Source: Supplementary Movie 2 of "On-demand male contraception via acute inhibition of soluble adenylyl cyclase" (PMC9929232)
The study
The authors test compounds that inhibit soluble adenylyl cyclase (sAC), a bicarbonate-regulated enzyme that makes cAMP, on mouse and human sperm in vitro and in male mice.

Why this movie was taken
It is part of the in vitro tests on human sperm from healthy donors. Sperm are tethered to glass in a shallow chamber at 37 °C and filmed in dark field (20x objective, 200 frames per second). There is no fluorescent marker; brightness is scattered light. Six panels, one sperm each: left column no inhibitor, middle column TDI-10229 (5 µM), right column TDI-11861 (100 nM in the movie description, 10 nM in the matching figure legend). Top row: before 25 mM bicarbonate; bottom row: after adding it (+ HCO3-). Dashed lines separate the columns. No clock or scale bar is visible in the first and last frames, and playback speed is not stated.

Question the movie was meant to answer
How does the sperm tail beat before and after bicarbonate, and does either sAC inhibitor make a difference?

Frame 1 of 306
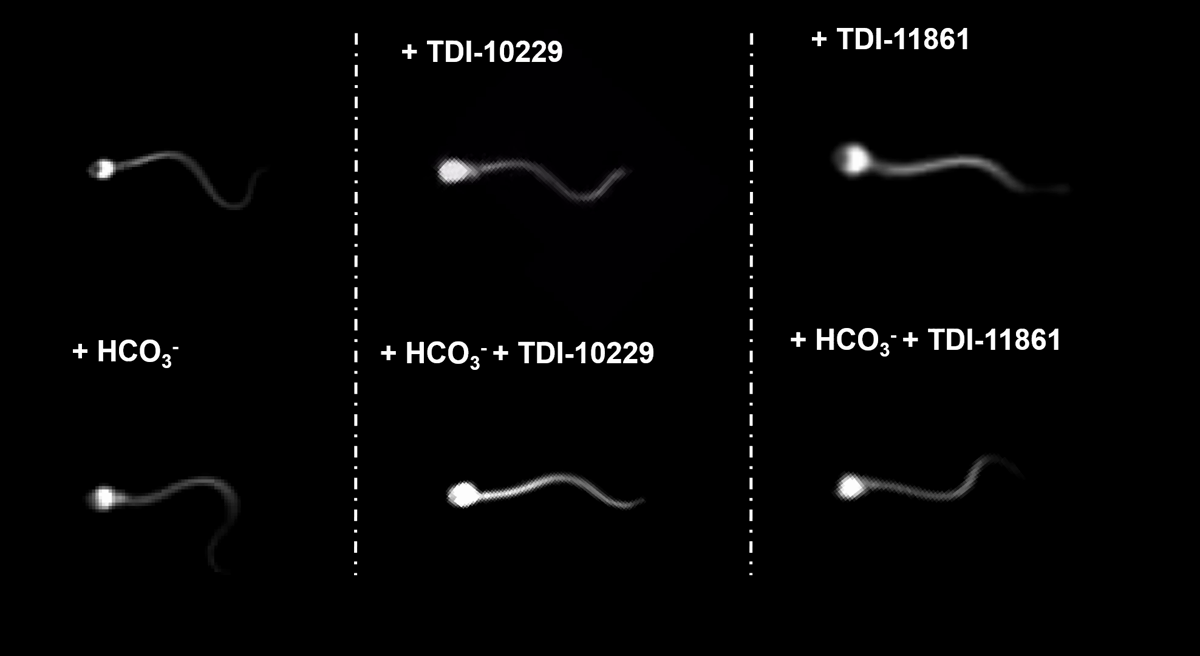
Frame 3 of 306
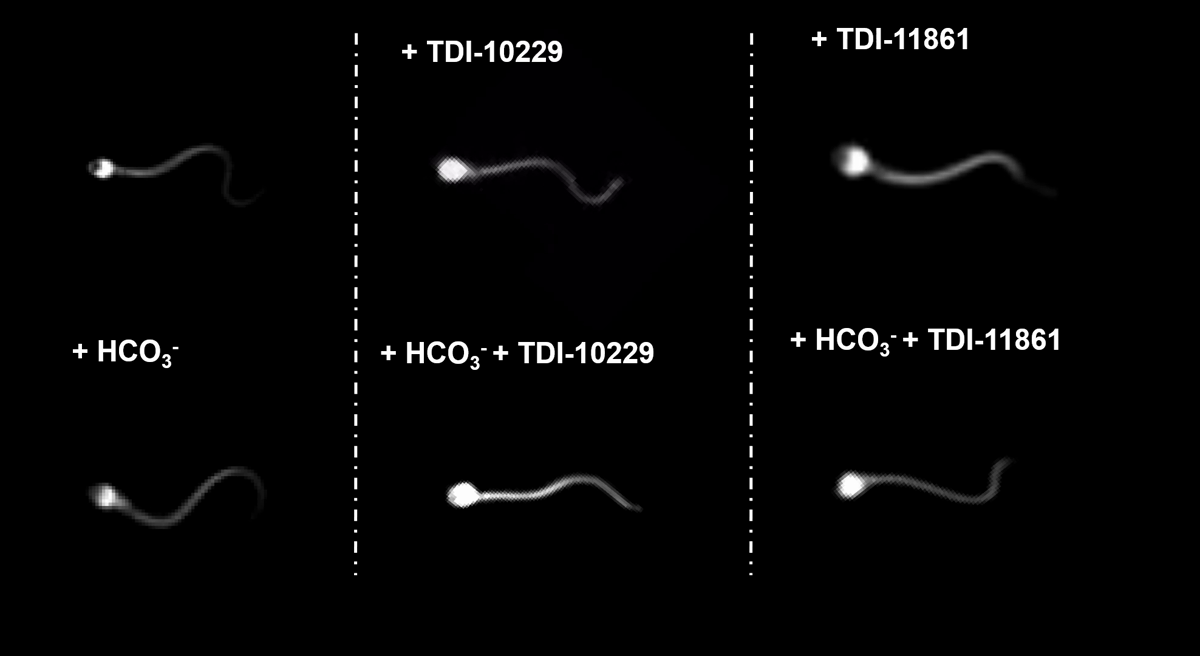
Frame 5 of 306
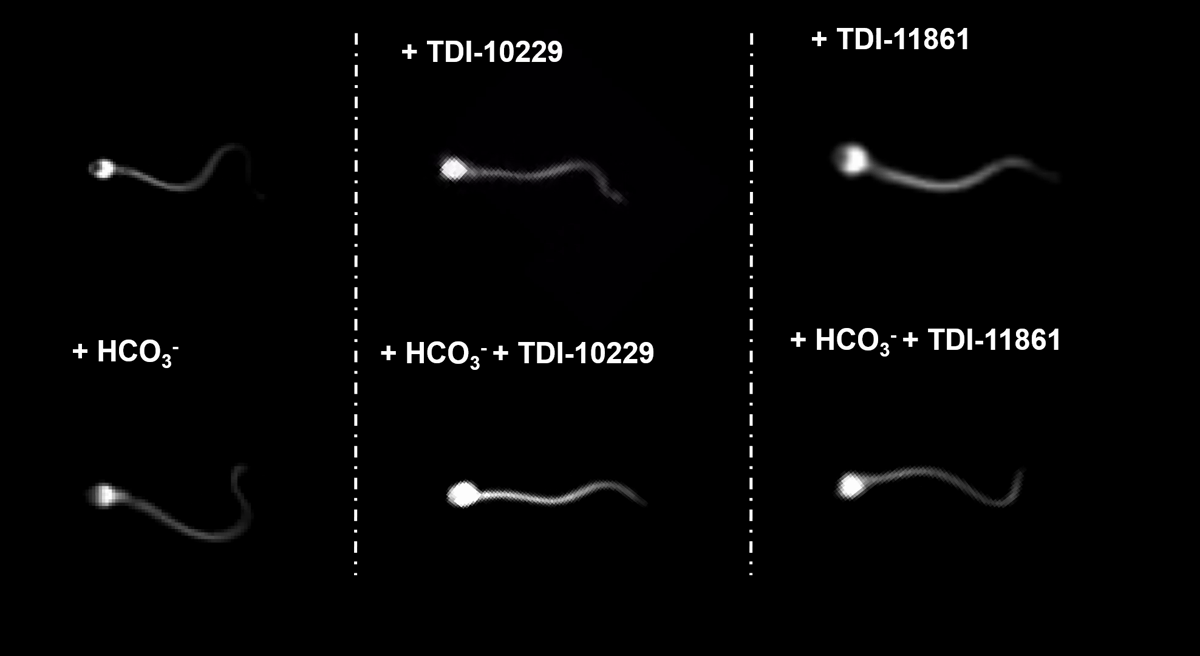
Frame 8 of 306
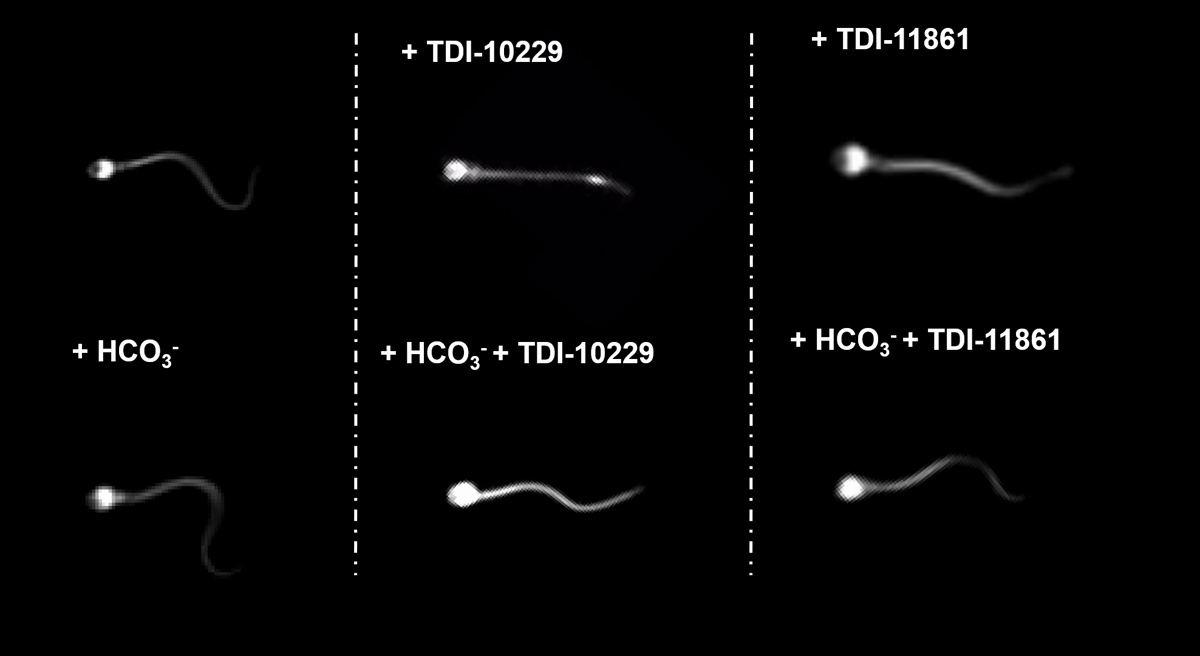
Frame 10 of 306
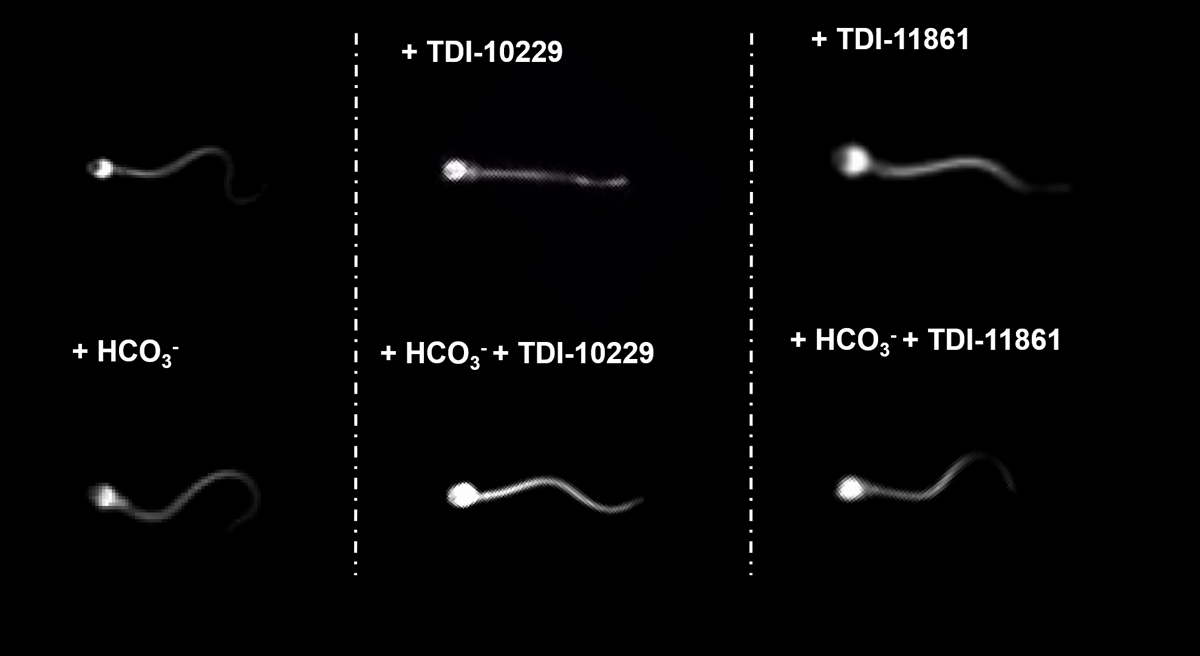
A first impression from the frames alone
Amplitude nearly doubles at unchanged rate, implying faster microtubule sliding even without a higher frequency. Both tails take about 6.5 frames per beat, but the bicarbonate-only tail sweeps almost twice as wide. Interdoublet sliding scales with bend angle, so sliding speed scales roughly with angular amplitude times frequency. If the two cells are comparable, dyneins in the bicarbonate cell slide doublets substantially faster although beat counting would report no response. sAC-cAMP-PKA output might therefore be better scored as sliding velocity than as beat frequency in cells that already beat fast.

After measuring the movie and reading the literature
Wider tail swing at the same beat rate
In this film one bicarbonate-treated human sperm beats as fast as one untreated sperm but swings its tail wider, by about 1.4 to 1.7 times once image scale is considered rather than nearly twice, and two cells cannot show that bicarbonate sped up the tail's motors.

The claim needs the same sperm before and after bicarbonate, at one scale, in many cells. The movie offers one untreated and one treated cell, so cause and mechanism are untested. What can be checked is whether the two beats differ as described; I traced both tails in every frame.

The equal pace holds: 6.49 and 6.43 file frames per beat. Both left panels share a regular skip, best fitted as 1.65 camera frames per file frame (2.65 is a close second). Corrected, both beat near 18.6 Hz, if the source clips were complete. The paper's means are 17.8 Hz basal and 26.4 Hz with bicarbonate, so the untreated cell is average and the treated one slow for its condition. They are not cells that already beat fast.

The treated tail swings wider, 1.75-fold on screen. Its source pixels are enlarged 1.23-fold more, leaving 1.43-fold; taking tail length as the ruler instead leaves 1.68. Sliding follows angle. Referred to the tail base, angle is 1.13-1.32 times larger in mid-tail and up to 1.76 towards base and tip; unreferenced it is 1.4-1.6 times larger. A real but smaller difference between these two cells remains.

Is it a bicarbonate-sAC response? Sweep per length is higher with bicarbonate in 2 of 3 pairs and lower in 1 of 3. One that rises contains TDI-11861: distal angular swing doubles, although the drug blocks the cAMP rise and frequency gain in the population. The TDI-10229 pair falls. Focus and roll differ, so this does not disprove a response, but single pairs vary by as much as the claim. The mouse movie gave no usable repeat.

Against my reading, Fig. S3b pictures a human envelope about twice as wide after bicarbonate, by eye, with equal-looking scale bars. The wider swing is therefore already in the paper as a picture, though its legend does not mention it; the paper measures frequency alone. I put cell-to-cell difference plus unequal enlargement at 65% and a true bicarbonate effect on bend angle at 25%.

The nearest work, PMC4448887, followed 34 adhered human sperm through 4-aminopyridine: bend angle rose while frequency fell. Looking beyond beat counting is thus established practice. What would be new is a bicarbonate rise in angle at unchanged frequency, and that needs same-cell tangent-angle tracing with and without inhibitor.

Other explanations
1) Real bicarbonate-driven rise in bend angle, hence sliding speed (about 25%). For: 1 of 1 movie pair with residual angular excess at equal rate; 1 of 1 human uninhibited pair in Fig. S3b, by eye. Against: one cell per condition; comparable rise in the TDI-11861 pair; fall in the TDI-10229 pair.
2) Bicarbonate cell partly hyperactivated by another route such as Ca2+ (about 5%). For: adhered human sperm given 4AP show RMS proxidistal angle +57% in single-frequency cells. Against: there frequency fell in every cell; no Ca2+ data here.
3) Untreated beat plane tilted out of view (about 5%). For: dim distal tail, variable traced length. Against: in source pixels the untreated tail is not shorter (about 70 versus 62). In display px it is slightly shorter, so this depends on the scale assumption.
4) Equal rate made by playback: weakened by the shared 1.65 pattern, but different source clips before assembly are not excluded.

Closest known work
Nearest: PMC4448887 (opened). Adhered human sperm, same cell before and after 4-aminopyridine (n = 34): bend angle +88% overall, frequency lower in every cell, power not raised. Same: tethered human sperm, bend angle dissociated from frequency. Differs: 4AP not bicarbonate, frequency falls, no sliding velocity in the passages read. Left as new: only the untested possibility that bicarbonate raises angle at unchanged frequency.
PMC2991337 (opened): bicarbonate/CO2 raises human sperm beat frequency; no amplitude result in the passages read.
PMC10063217 (opened): model of activated and hyperactivated human waveforms.
PMC8159377 (opened): dynein power from tangent angles in tethered mouse sperm; no bicarbonate comparison in the passages returned.
PMC4298566 (opened): optogenetic cAMP accelerates the mouse beat.
PMC10480191 (opened): CO2/bicarbonate in human sperm; no waveform result in the passages returned.
PMC6613345 (not opened; abstract): large-scale human flagellar waveform analysis.

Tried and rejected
One file frame as 5 ms (about 31 Hz): rejected by the drop pattern. Advance of 1.35 native frames: no better than no drops in the untreated cell (0.865 versus 0.869), marginally better in the bicarbonate cell (0.860 versus 0.857). Magnification as the whole explanation: rejected, angular excess remains. Mouse movie as replication: tracing failed in 43% of untreated frames; second attempt crashed. First right-column traces started mid-tail, replaced by a check. A check ran out of memory. My first report labelled the finding an artefact; withdrawn, because a scale-free difference remains and Fig. S3b pictures the wider envelope.

